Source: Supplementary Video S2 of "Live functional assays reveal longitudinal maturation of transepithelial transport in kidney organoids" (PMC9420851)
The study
The authors grow kidney organoids from human pluripotent stem cells (H9 embryonic or BJFF.6 induced; the line used here is not stated), let them attach to Geltrex-coated culture plates or chamber slides, and film tubules live by confocal microscopy to test how they handle a fluorescent compound.

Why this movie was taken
It is a basic run of the assay on a day 35 organoid; no inhibitor is mentioned. Green is rhodamine 123 (Rh123, 10 µM), a fluorescent substrate of the efflux transporter MDR1 (P-glycoprotein), added to the bath medium just before imaging. Red is the lectin WGA (647 conjugate, overnight incubation), used to find tubular structures. Single panel with a tubule and the interstitium around it. The printed clock runs 00:00 to 00:24, read as h:min (24 min). The text says one image every 2 min, but about 24 distinct frames suggest a shorter interval. The scale bar value is not legible. Organoids were kept at 37°C, 5% CO2.

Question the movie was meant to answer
How is the Rh123 signal distributed among the interstitium, tubule cells and tubule lumen, and does this change over time?

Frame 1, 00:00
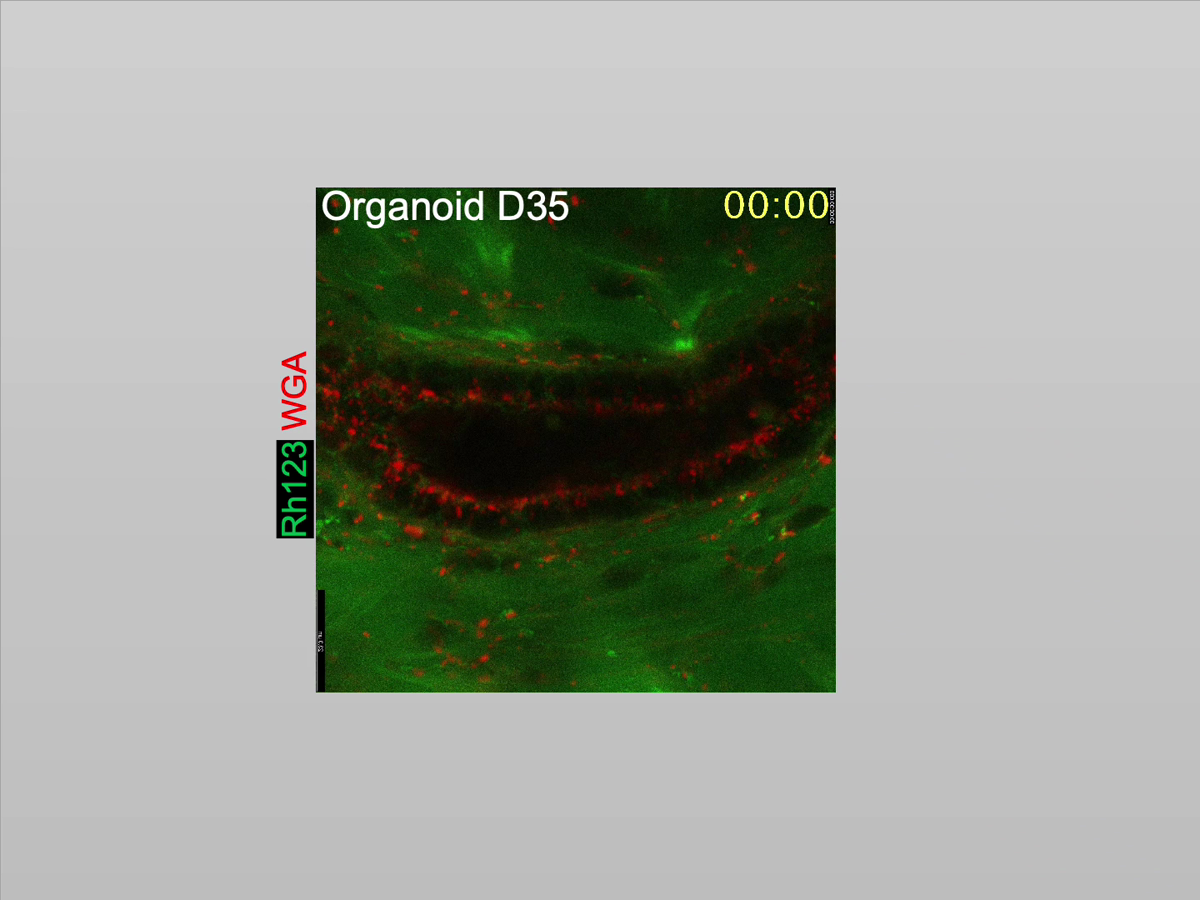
The tubule is a single-layered epithelium around an open lumen, embedded in stroma. In kidney tubules, such cells are joined by tight junctions, with their basal side facing the interstitium and their apical side facing the lumen. WGA binds sialic acid and N-acetylglucosamine on glycoproteins. Here it marks puncta concentrated along the luminal side of both walls, which supports apical-basal polarity; the punctate pattern after overnight incubation probably includes lectin taken up into endosomes. Scattered puncta in the stroma show that WGA is not specific to the tubule.

Rh123, a lipophilic cation, can cross membranes and in living cells is drawn into mitochondria by their negative potential. MDR1, normally apical in kidney tubules, uses ATP to pump it out toward the lumen. The assay therefore asks whether dye from the bath crosses the epithelium from base to apex and collects in the lumen.

At this moment Rh123 has already permeated the interstitium, brightening fibre-like strands and leaving dark ovals that are probably stromal nuclei. The epithelium and lumen remain nearly dark, so the tubule wall is holding back free, rapid leakage. That darkness cannot yet separate slow entry from efficient efflux, and it says nothing directly about MDR1 activity.

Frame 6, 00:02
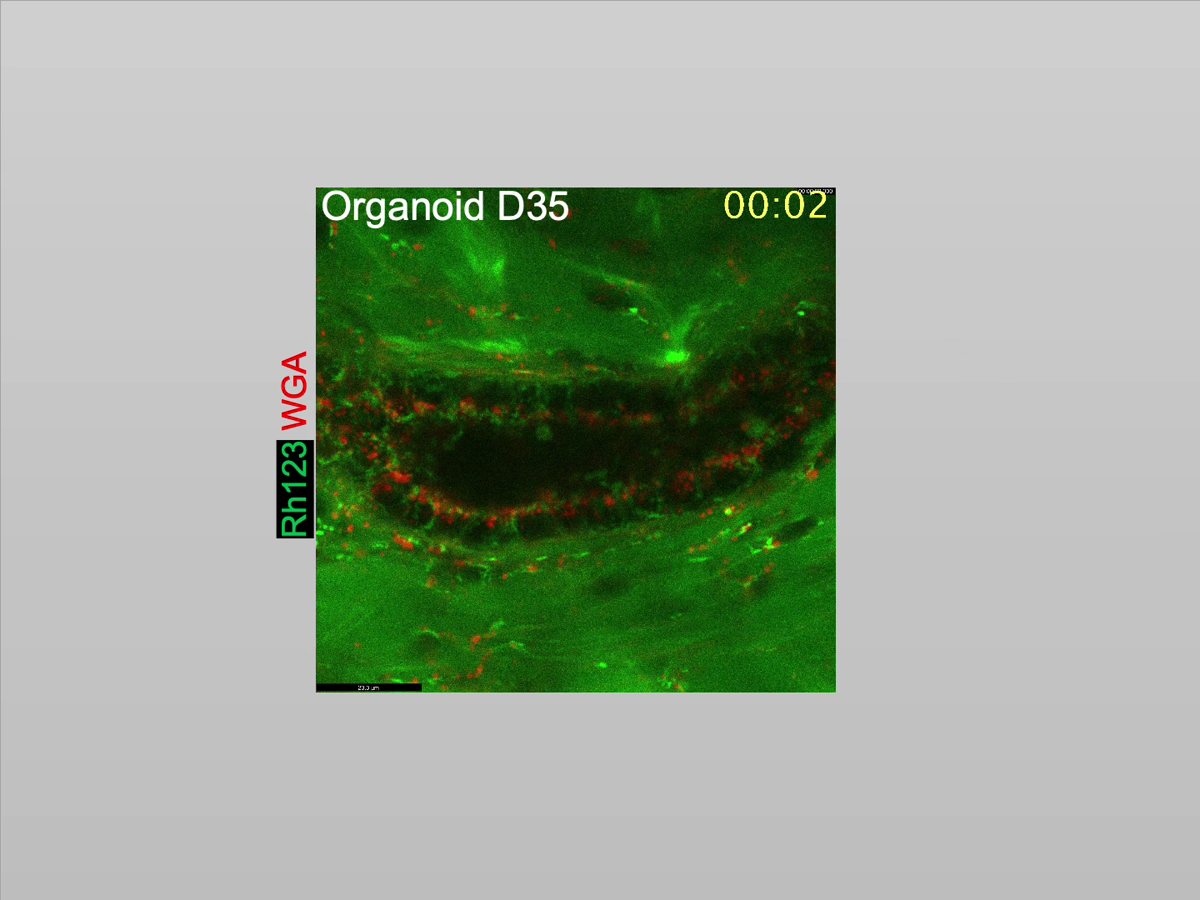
The tubule cells have begun taking up Rh123 within two minutes, so part of their darkness at the start reflected how recently the dye had arrived. The dye now traces fine, wavy threads through both walls, running between dark rounded areas that are probably nuclei and gathering among the WGA puncta toward the apical side. Threads of this shape suggest mitochondria, whose negative interior concentrates the cation; dye in the narrow spaces between neighbouring cells could account for some of the lines running across the wall. In kidney tubules organic cations usually enter cells from the basal side through carriers such as OCT2 (PMC8763702), a possible route here beside simple membrane crossing. Stromal cells beside the tubule show similar short, bright threads, and the interstitium as a whole has brightened as more dye diffuses in from the bath.

The open lumen has also gained a little, from almost nothing to about a fifth of the interstitial signal. It gains less than the presumed nuclei beside it, so stray light from the walls could explain it and luminal entry is not yet shown. Two rounded bodies in the lumen, possibly shed cells, fragments or apical protrusions, were faintly present at the start and have brightened more than twofold, gaining more than the fluid around them. The tissue also shifted slightly between these first two images, so individual structures cannot be followed exactly across this step.

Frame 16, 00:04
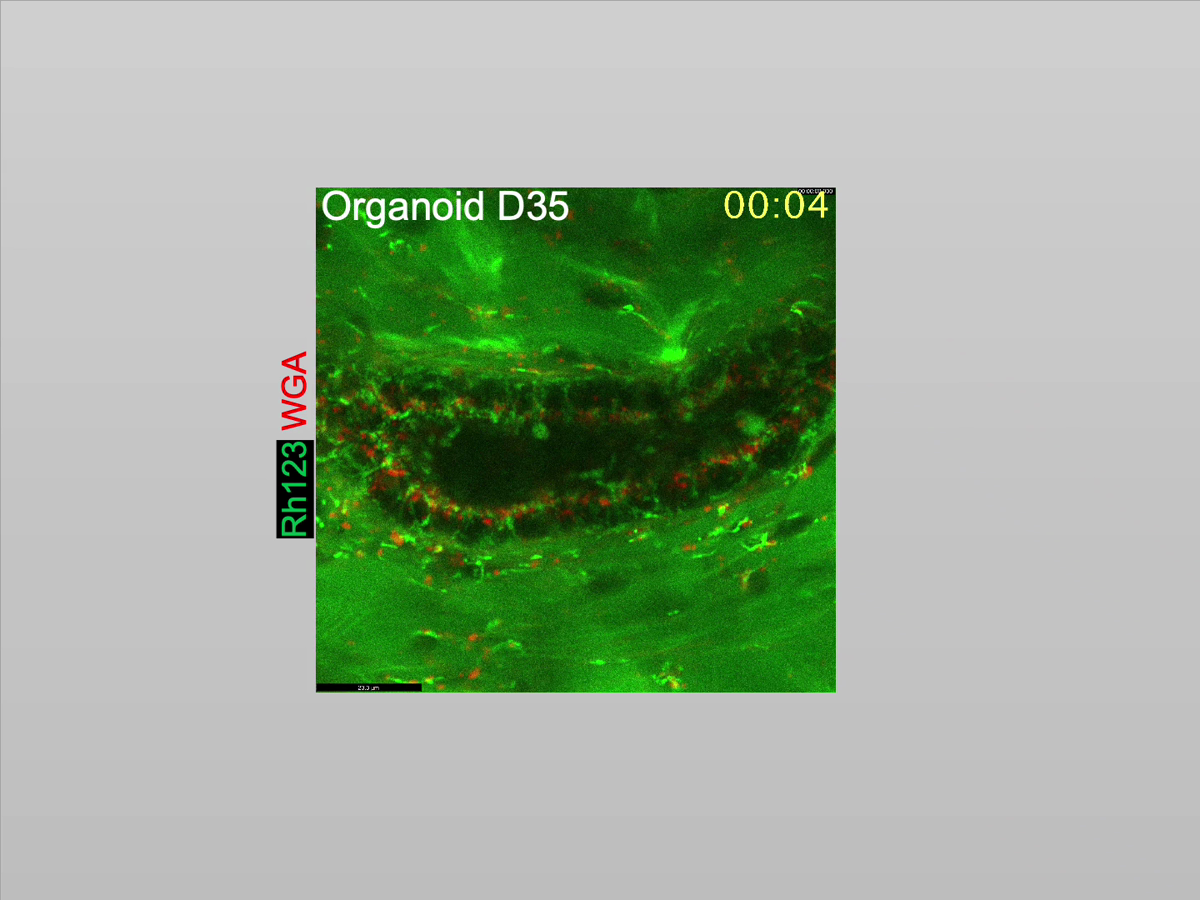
The tubule cells keep loading Rh123, and they now retain it more strongly in discrete intracellular structures than in their cytoplasm. The threads in both walls have brightened and become more continuous, especially near the WGA-marked apical side, while the presumed nuclei between them stay dark. This fits continued potential-driven uptake into mitochondria. Stromal cells along the tubule's base load in the same way, so this uptake is not special to the epithelium. The diffuse interstitial signal is still rising substantially, but by little more than half its previous step, suggesting that dye arriving from the bath is slowing while cells continue to accumulate it.

The luminal fluid has gained about as much as in the first two minutes and stands near 30% of the interstitial signal. It is still darker than the presumed nuclei, so the rise could include out-of-focus light from the walls. Two rounded bodies within the luminal space have brightened more clearly. If they are shed cells or fragments, they may be concentrating small amounts of dye that crossed the wall; if they are apical protrusions, they could have filled from their parent cells. Neither case demonstrates MDR1 efflux yet.

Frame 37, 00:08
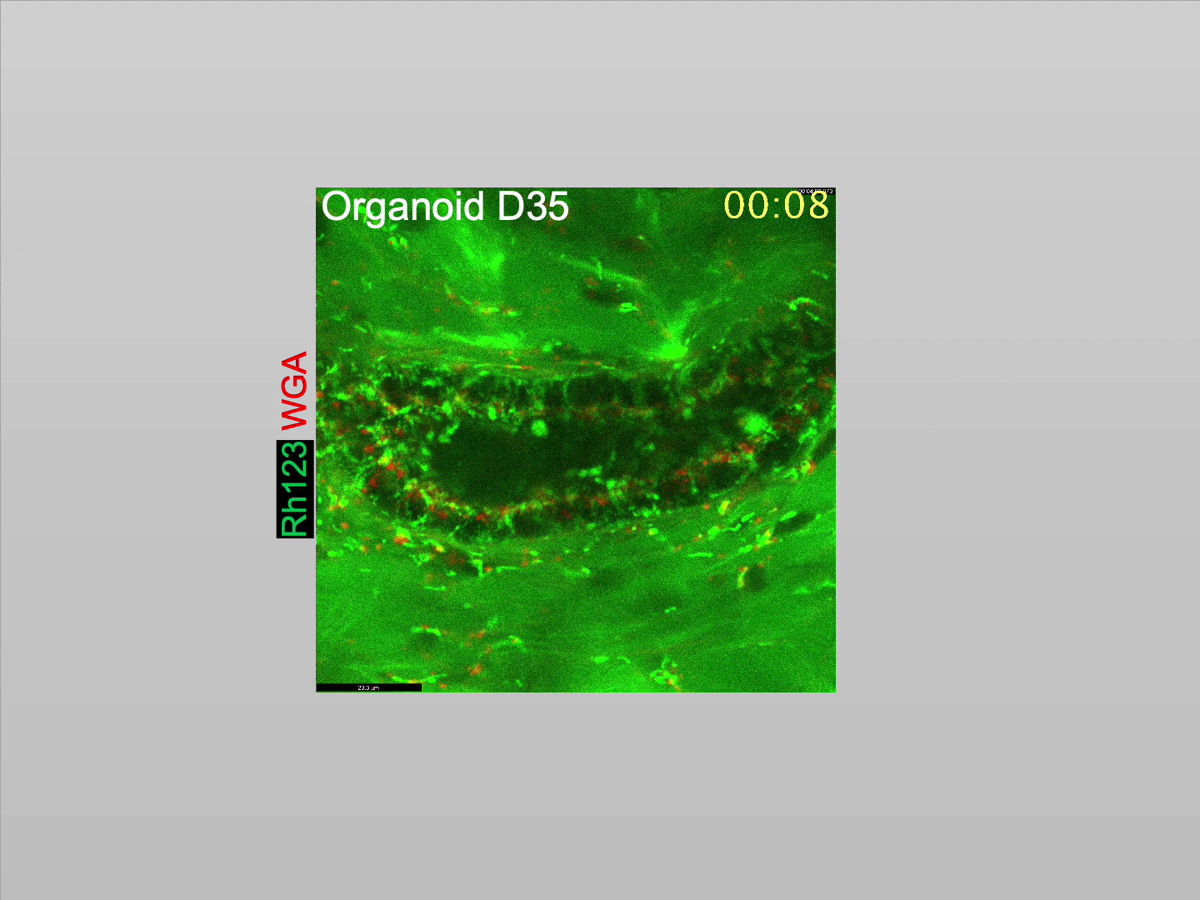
The tubule cells are still taking up Rh123 faster than dye builds up in their lumen. Bright structures in both walls have gained signal steadily, and many that looked like fine threads now appear thicker or more clumped, most clearly at the curved end of the tubule and along the apical side. Continued loading of mitochondria probably explains this; the thickening may be partly glare as they brighten, so it is not good evidence of mitochondrial swelling. Between them, the presumed nuclei stay dark.

The interstitium is still brightening, though at about half its rate of the previous two minutes, so the cells are concentrating dye from a supply that is still rising but levelling off. The rounded bodies in the lumen also keep brightening, which suggests they bind or accumulate dye rather than merely reflecting the fluid around them.

The luminal fluid has gained as much as the interstitium over these four minutes and now holds about 40% of its signal. It has also gained more than the presumed nuclei, which lie closer to the bright stores, so stray light alone explains the rise poorly and some dye is probably crossing. The epithelium still holds the lumen well below the interstitium, and the rise does not yet tell MDR1 efflux from passive crossing.

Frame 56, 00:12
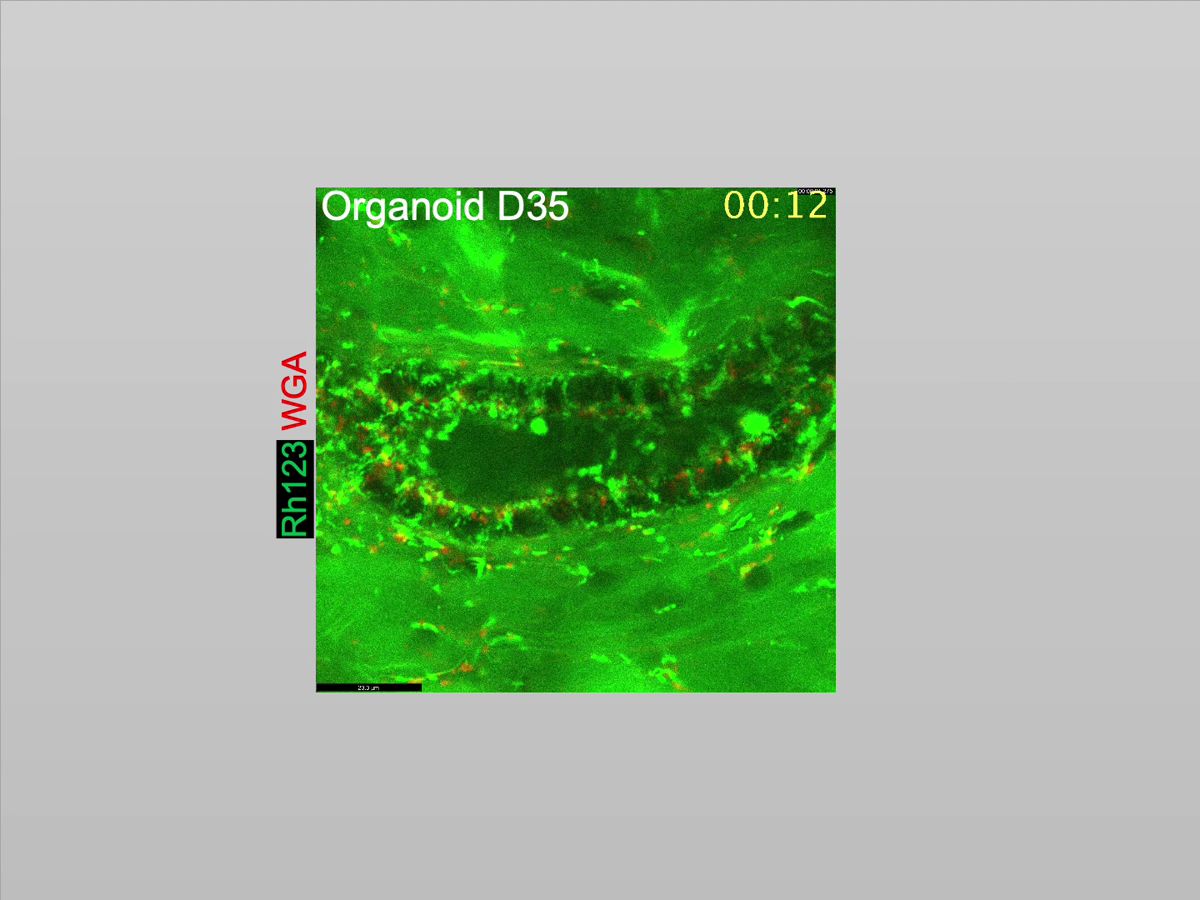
The tubule cells are still loading Rh123, and their lumen keeps gaining dye at a steady rate. The luminal fluid has now become slightly brighter than most of the dark, presumably nuclear areas of the wall. Stray light should affect those areas at least as much, since they lie among the brightest structures, so dye has very probably crossed the epithelium. MDR1 efflux at the apical membrane could carry it, but so could passive diffusion or slow leakage between cells: the lumen still shows only a little over half the interstitial signal, so no uphill transport is evident.

The interstitium continues to level off and has gained only about half as much as the lumen over these four minutes. The lumen is therefore catching up with its supply. Its fluid is a little brighter toward the curved end, beside the most heavily loaded cells, where out-of-focus light may add to it. Presumed mitochondria in both walls continue to fill, and Rh123 increasingly overlaps WGA puncta near the apical side. The two rounded luminal bodies have brightened strongly without drifting, which suggests that they are attached to the wall or trapped, and that they concentrate dye themselves.

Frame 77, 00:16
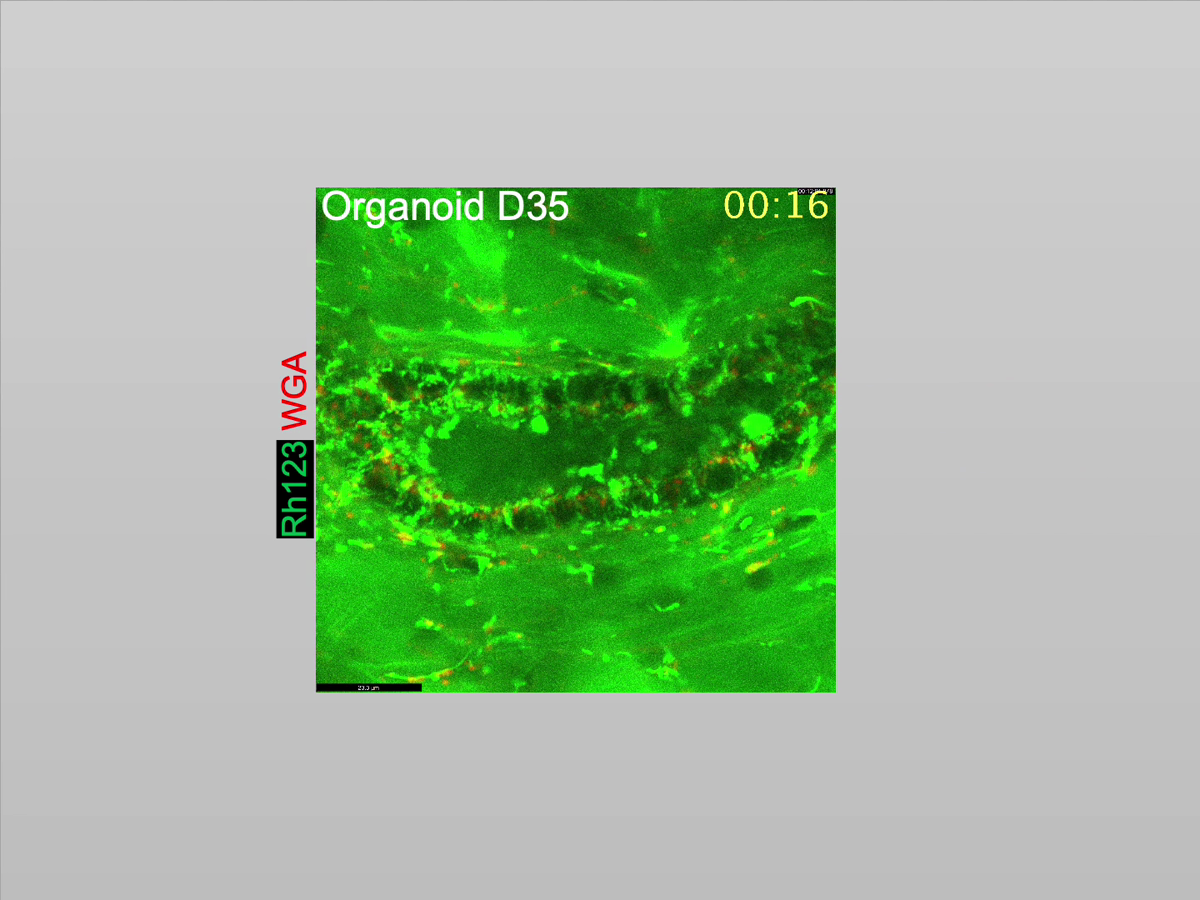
The tubule keeps passing Rh123 into its lumen at an undiminished rate while its cells go on storing dye. The luminal fluid now holds about 70% of the interstitial signal and stands out clearly from the dark, presumably nuclear areas in the walls, which have gained little; this strengthens the case that dye has crossed the epithelium. The interstitium has barely risen, so the difference across the wall is shrinking, yet filling has not slowed. A leak driven only by that difference should slow, so the steady rate leans toward transport out of the loaded cells, although display brightness and dye binding make this weak evidence. The lumen is still dimmer than the interstitium, so the movie shows no uphill transport.

The fluid is not even: it is brighter near the curved end than farther along. A small molecule should mix across so narrow a space within seconds, so glow from the heavily loaded curved end, or cell material farther along in this plane, is more likely than local entry.

Rh123-loaded structures, probably mitochondria, now form a denser band along the apical side near the curved end. The smaller luminal body has become less round yet stays against the wall, favouring attachment over a free-floating fragment.

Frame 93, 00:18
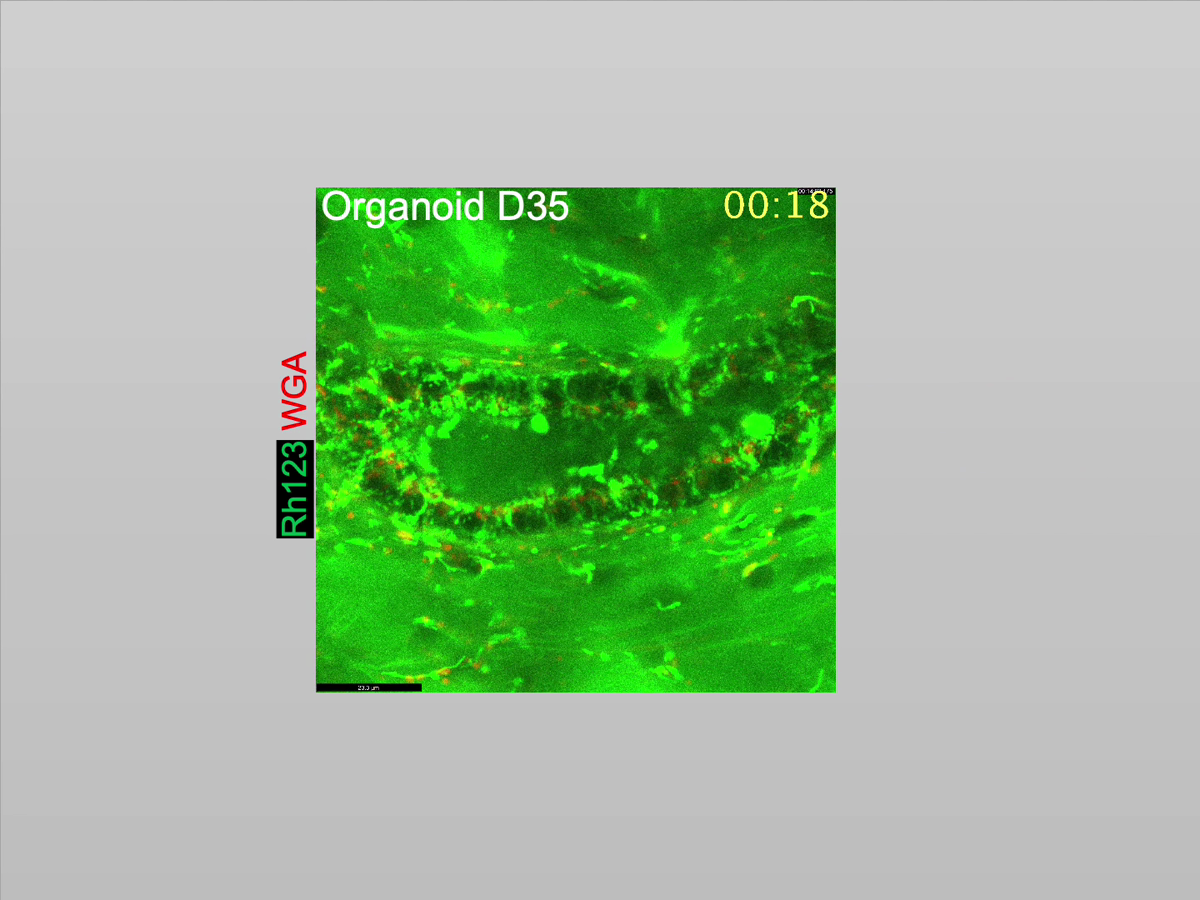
The tubule continues to move Rh123 into its lumen at the same pace, while the interstitium has nearly stopped gaining. Over these two minutes the luminal fluid near the curved end brightens by as much as in earlier intervals and reaches about three quarters of the interstitial signal. The dye-loaded structures in the walls, probably mitochondria, keep nearly the same pattern, and those at the curved end are still brightening; elsewhere the brightest are at display saturation, which hides further loading. The presumed nuclei hardly change, so free dye in the cells may be near a steady level while dye leaves them for their stores and perhaps the lumen.

The open space near the curved end remains brighter than the region farther along the tubule, a contrast that was absent in the first minutes. Connected fluid should mix quickly, so cell bodies or material filling the lumen in this plane may keep the farther region dark, or glow from the loaded curved end may brighten the near one.

The epithelium still keeps its lumen below the interstitium. Entry that continues unslowed as that apparent gradient shrinks is compatible with MDR1 efflux from the cells, and less readily with simple leakage between them. The two rounded luminal bodies hold their positions, again suggesting attachment or trapping.

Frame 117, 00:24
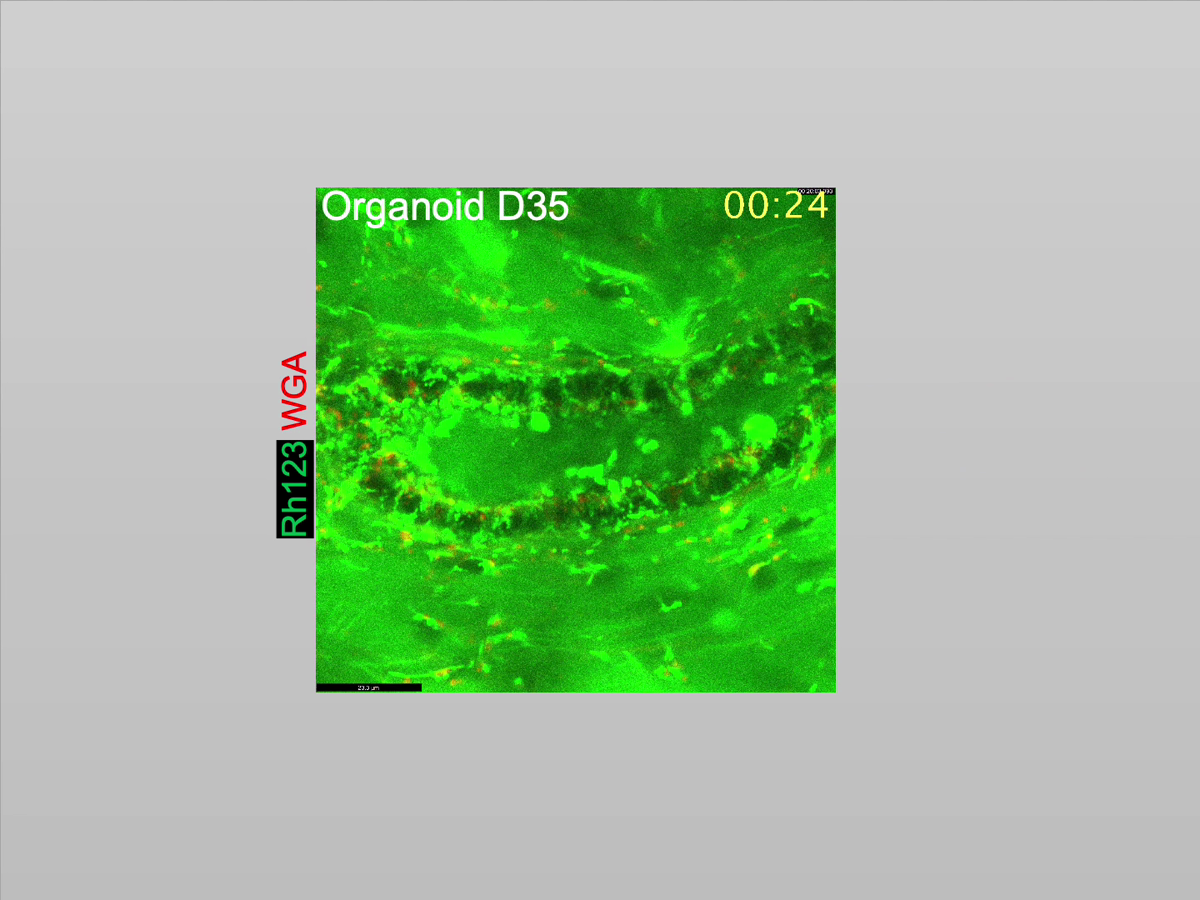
The tubule has continued to fill its lumen with Rh123 without slowing, and the fluid near the curved end now matches the dimmer interstitium along the tubule's side. It brightens steadily over these six minutes, while the presumed nuclei in the walls stay dark at about half its level, so stray light is a poor explanation for the whole rise. The interstitium gains only about a quarter as much over the same time, so the apparent gradient from interstitium to lumen has almost closed.

Dye-loaded structures thicken along the apical side of the curved end, probably through further mitochondrial loading, though nuclei and WGA puncta there change outline and a blurred stromal body appears, suggesting some focal drift. Glow from that end may raise the fluid beside it, since the lumen farther along remains dimmer.

Across the movie, Rh123 brightens the interstitium first and then cells and lumen together, with the lumen at the lower level early on. The lumen rises almost linearly from the first minutes while its supply levels off. That fits basal entry followed by apical MDR1 efflux better than a leak that should slow as the gradient closes, but leakage is not excluded. Dye bound to stroma may exaggerate the interstitial level, so brightness cannot settle whether transport is uphill.

